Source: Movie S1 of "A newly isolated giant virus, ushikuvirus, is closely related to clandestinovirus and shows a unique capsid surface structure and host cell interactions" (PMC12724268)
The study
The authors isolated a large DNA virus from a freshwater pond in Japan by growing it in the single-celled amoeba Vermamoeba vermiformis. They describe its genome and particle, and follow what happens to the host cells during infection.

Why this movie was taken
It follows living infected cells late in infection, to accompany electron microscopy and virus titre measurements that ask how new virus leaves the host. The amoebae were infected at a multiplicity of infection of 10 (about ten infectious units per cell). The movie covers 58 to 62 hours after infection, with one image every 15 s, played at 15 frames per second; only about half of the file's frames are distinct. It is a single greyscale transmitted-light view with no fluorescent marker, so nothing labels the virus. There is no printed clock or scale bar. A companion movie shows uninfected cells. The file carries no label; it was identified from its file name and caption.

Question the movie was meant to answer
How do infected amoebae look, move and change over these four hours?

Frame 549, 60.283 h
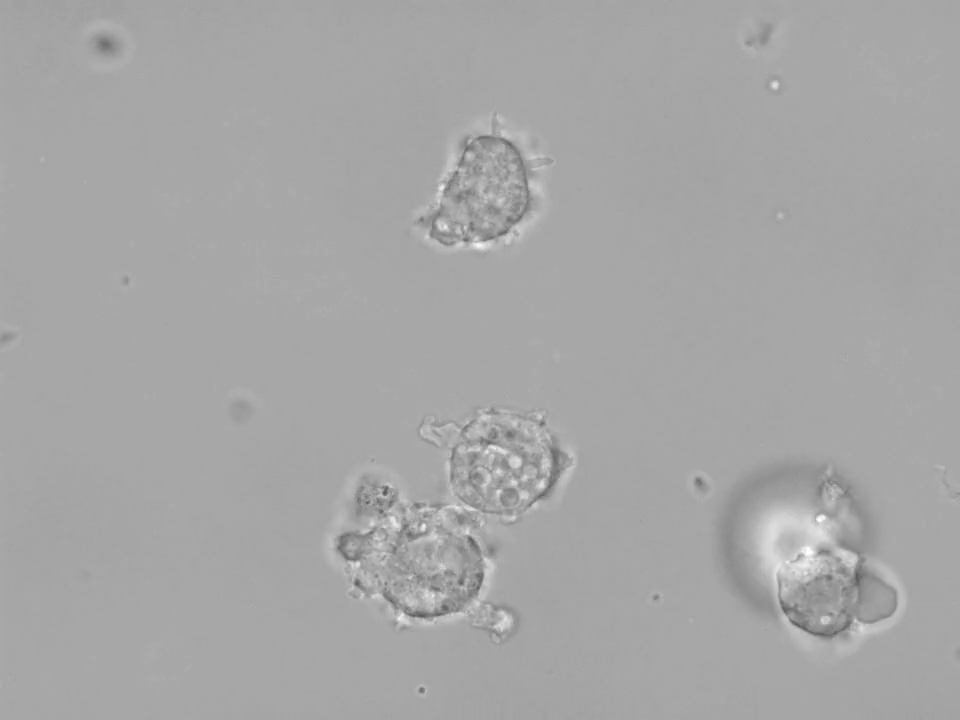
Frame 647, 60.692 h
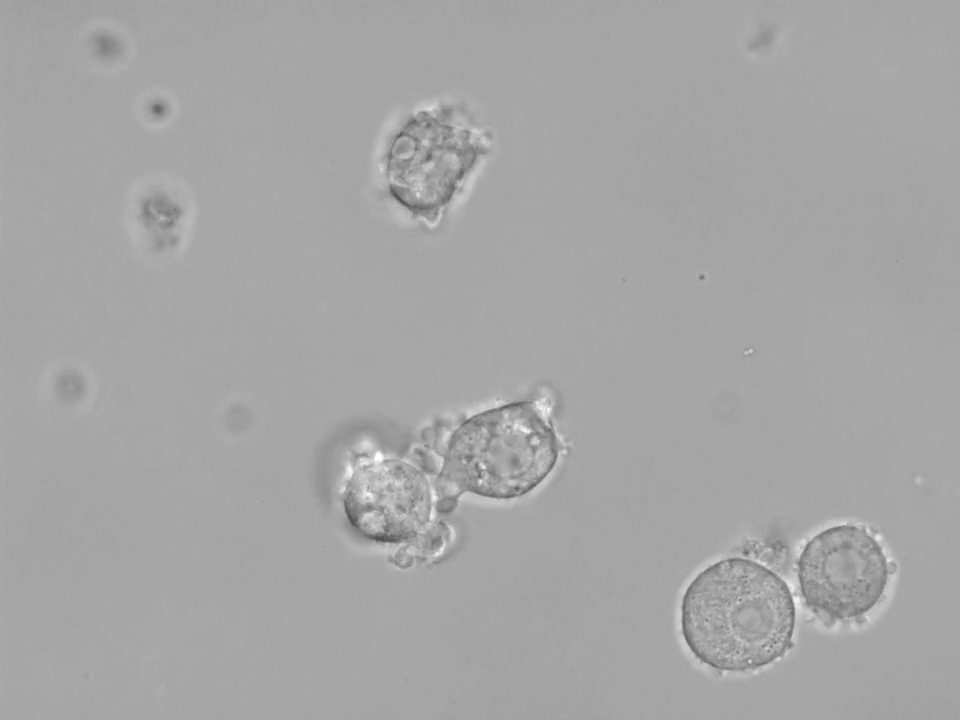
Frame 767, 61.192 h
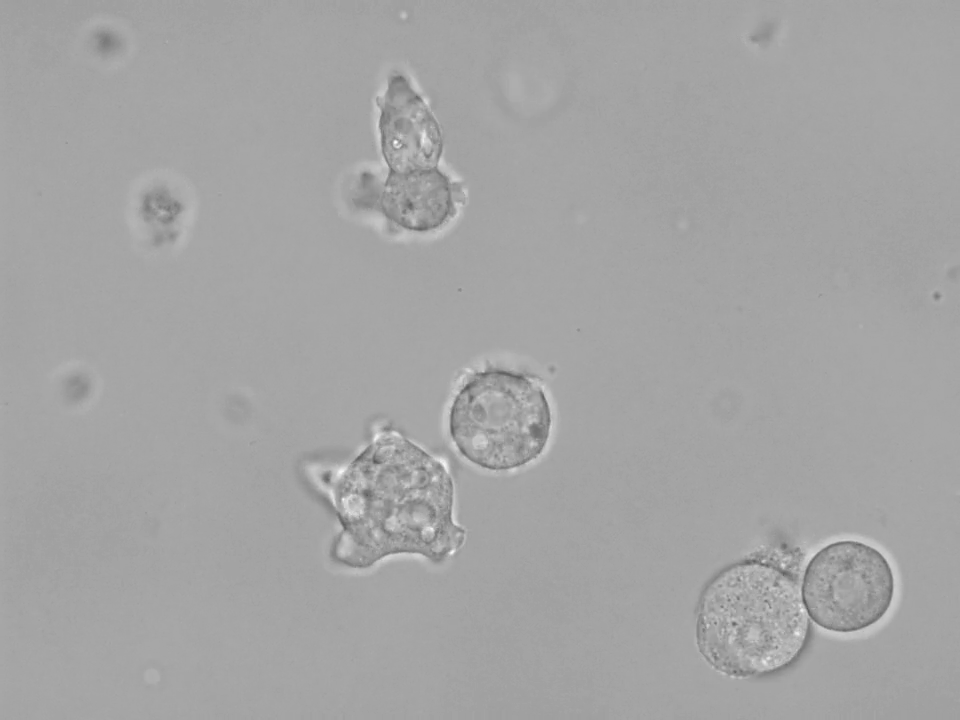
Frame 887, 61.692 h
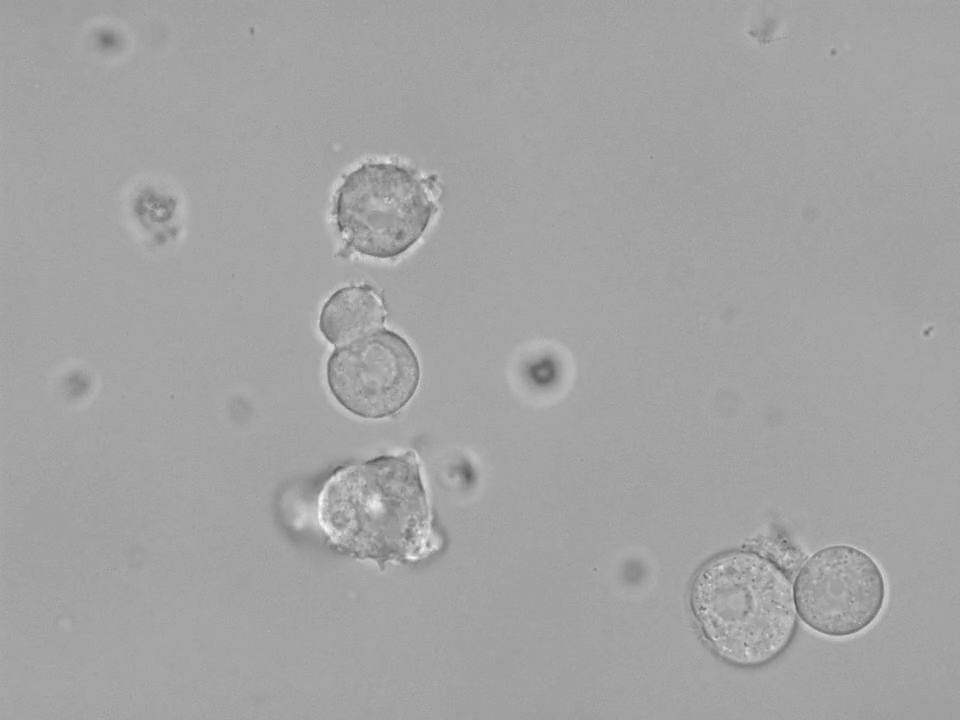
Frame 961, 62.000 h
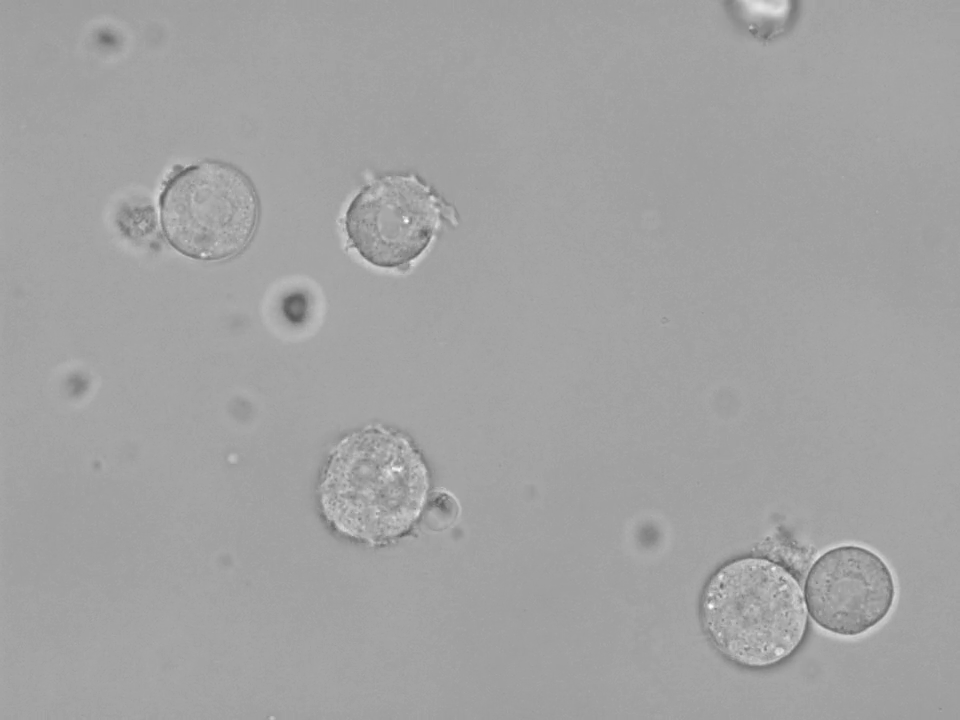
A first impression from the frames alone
A giant lobe shrinks into a ragged granular tuft that resembles the right-hand cell's frond. Seen: the rounded lobe at 61.65-61.69 h becomes a ragged, tapered, granular arm by 61.77 h, then a small remnant at the cell margin by 61.88 h, while the main body stays smooth and fine-grained. The arm looks like the frond on the right-hand cell. Inference: fronds could be residues of incompletely withdrawn lobes (membrane, vesicles, cytoplasm) and not settled debris, giving a route for shedding material without lysis. The small granular body lies close by at the end, so some of the apparent tuft may belong to it.

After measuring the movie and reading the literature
Infected amoeba's big lobe shrinks without leaving a frond
In four of four large-lobe episodes on four infected amoebae in this movie, the lobe was drawn back without leaving a lasting grainy tuft (one had a thin, still shrinking cap when the movie ended), so the tuft on a neighbouring cell is probably something else.

What cannot be tested comes first: nothing labels membrane or virus, there is one focal plane, and the only frond forms partly out of focus. Contents, virus release and mechanism are open.

Late in infection ushikuvirus-infected amoebae become smooth and round, and the paper proposes release without lysis. The reader saw a lobe become a ragged arm and suggested that fronds are residues of such lobes.

The lobe is real. It bulges at frames 871-877, becomes a spiky sphere on a smooth nucleated body, and turns into an arm at 901-905. The arm then lengthens, shortens and makes new rounded blebs; its reach is about 63 px at 903, 21 at 911, 64 at 913, 41 at 939 and 9 at 961, still falling. One bleb and a small ring look nearly free at 935-939 but appear to rejoin. A thin cap remains at the end. The granular body next to it was there beforehand.

If lobes make fronds, other lobes should leave them. I found three further large-lobe or cap episodes on three other cells: the top cell at 761-771, the lower-right cell at 357-363 and the frond-bearing cell at 665-791. All three were withdrawn with no lasting tuft. Overall 0 of 4 episodes, on 4 cells, left a frond. This is not a full census. The frond-bearing cell is the best control: its cap vanished while its frond stayed. That frond came into view at frames 11-13 with no giant lobe visible in frames 1-9, although there was haze at frame 7, and it lasted about 3.9 h.

Texture stability did not settle the matter. Allowing rotation, correlation was 0.67 for the arm and 0.69, 0.92, 0.85 and 0.97 for the frond: the earliest frond window matches the arm.

In the frames sampled, the one control movie shows small lobes but no giant lobe on a smooth sphere and no frond; a single field cannot tie either to infection.

Best reading: blebbing withdrawal of a polar lobe during rounding, possibly near encystment, with the frond a separate adherent aggregate. The first part is seen in this field; actomyosin withdrawal and the frond's nature are inferred. Text, Figs 1-6 and 15 and the supplement describe rounding, some cysts and presumed exocytosis, but no lobes or fronds. Bleb cycles and bleb-derived vesicles are known in other cells, and the closest relative also rounds this host without lysis. What is left as new is a small description, so interest is low.

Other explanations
1. Frond is residue of an incompletely withdrawn lobe (reader): about 7%. For: ragged dark look; frond origin partly out of focus; a thin cap persists at 961; early frond correlation equals the arm. Against: 0 of 4 episodes left a frond; the one frond had no visible giant lobe before it; arm made of changing blebs, frond of fixed fine grains.
2. Lobe sheds small vesicles or virus while retracting: about 15%, not testable here. For: near-free bleb and ring at 935-939. Against: they appear to rejoin; no lasting free body from 921 in the sector searched except one speck.
3. The tuft is only the neighbouring granular body: rejected as the whole account; body seen before arrival and distinct from the cap.
4. Second cell or failed division: about 5%. For: sharp boundary. Against: bulge grows from the cell within about a minute, no second nucleus seen, reabsorbed.
5. Focus or angle artefact: explains the bright 871-875 bulge and perhaps the double rim after 919, not the in-focus arm.
6. Early encystment as the cause of the smooth body with one active pole: about 15%, compatible with the best explanation. For: paper reports some infected cysts. Against: no wall shown here, movie ends too soon.

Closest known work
Nearest for the behaviour: PMC4632591 (opened, passages): blebs expand in about 10-30 s, then retract over 1-2 min, with wrinkling and repeated cycles. Same: cyclic extension and withdrawal. Differs: model and other cell types; here the whole lobe takes about 15 min. Nearest for the system: PMC8383183 (clandestinovirus, opened, passages): same host, rounding, detachment, no lysis, exocytosis stated; no lobes in passages read. PMC12724268 (source, opened): same movie, lobes not described. PMC8552732 (opened, passages): time-lapse of infected Acanthamoeba with rounding, intercellular bridges, rotation; no lobe residue in passages read. PMC10753850 (opened, passages): blebs can become shed vesicles in cancer cells, so the general idea is not new. PMC6988830, PMC10100661, PMC9116030: search openings only. Left as new: only the description of large lobes withdrawn on ushikuvirus-infected Vermamoeba, 4 episodes in one field.

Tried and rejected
Automatic segmentation with a distance-transform body failed in many frames; areas unused. Volume conservation dropped because fits after 919 are unstable. Texture correlation: first frond patch included cell edge; smaller patches gave arm 0.60 against frond 0.69, 0.93, 0.72; allowing rotation gave arm 0.67 against frond 0.69, 0.92, 0.85, 0.97. Not decisive, so the argument does not rest on it. Patch centres were set by hand. Top-left peanut-shaped cell (297-401) leaves the field before an outcome and is not counted.

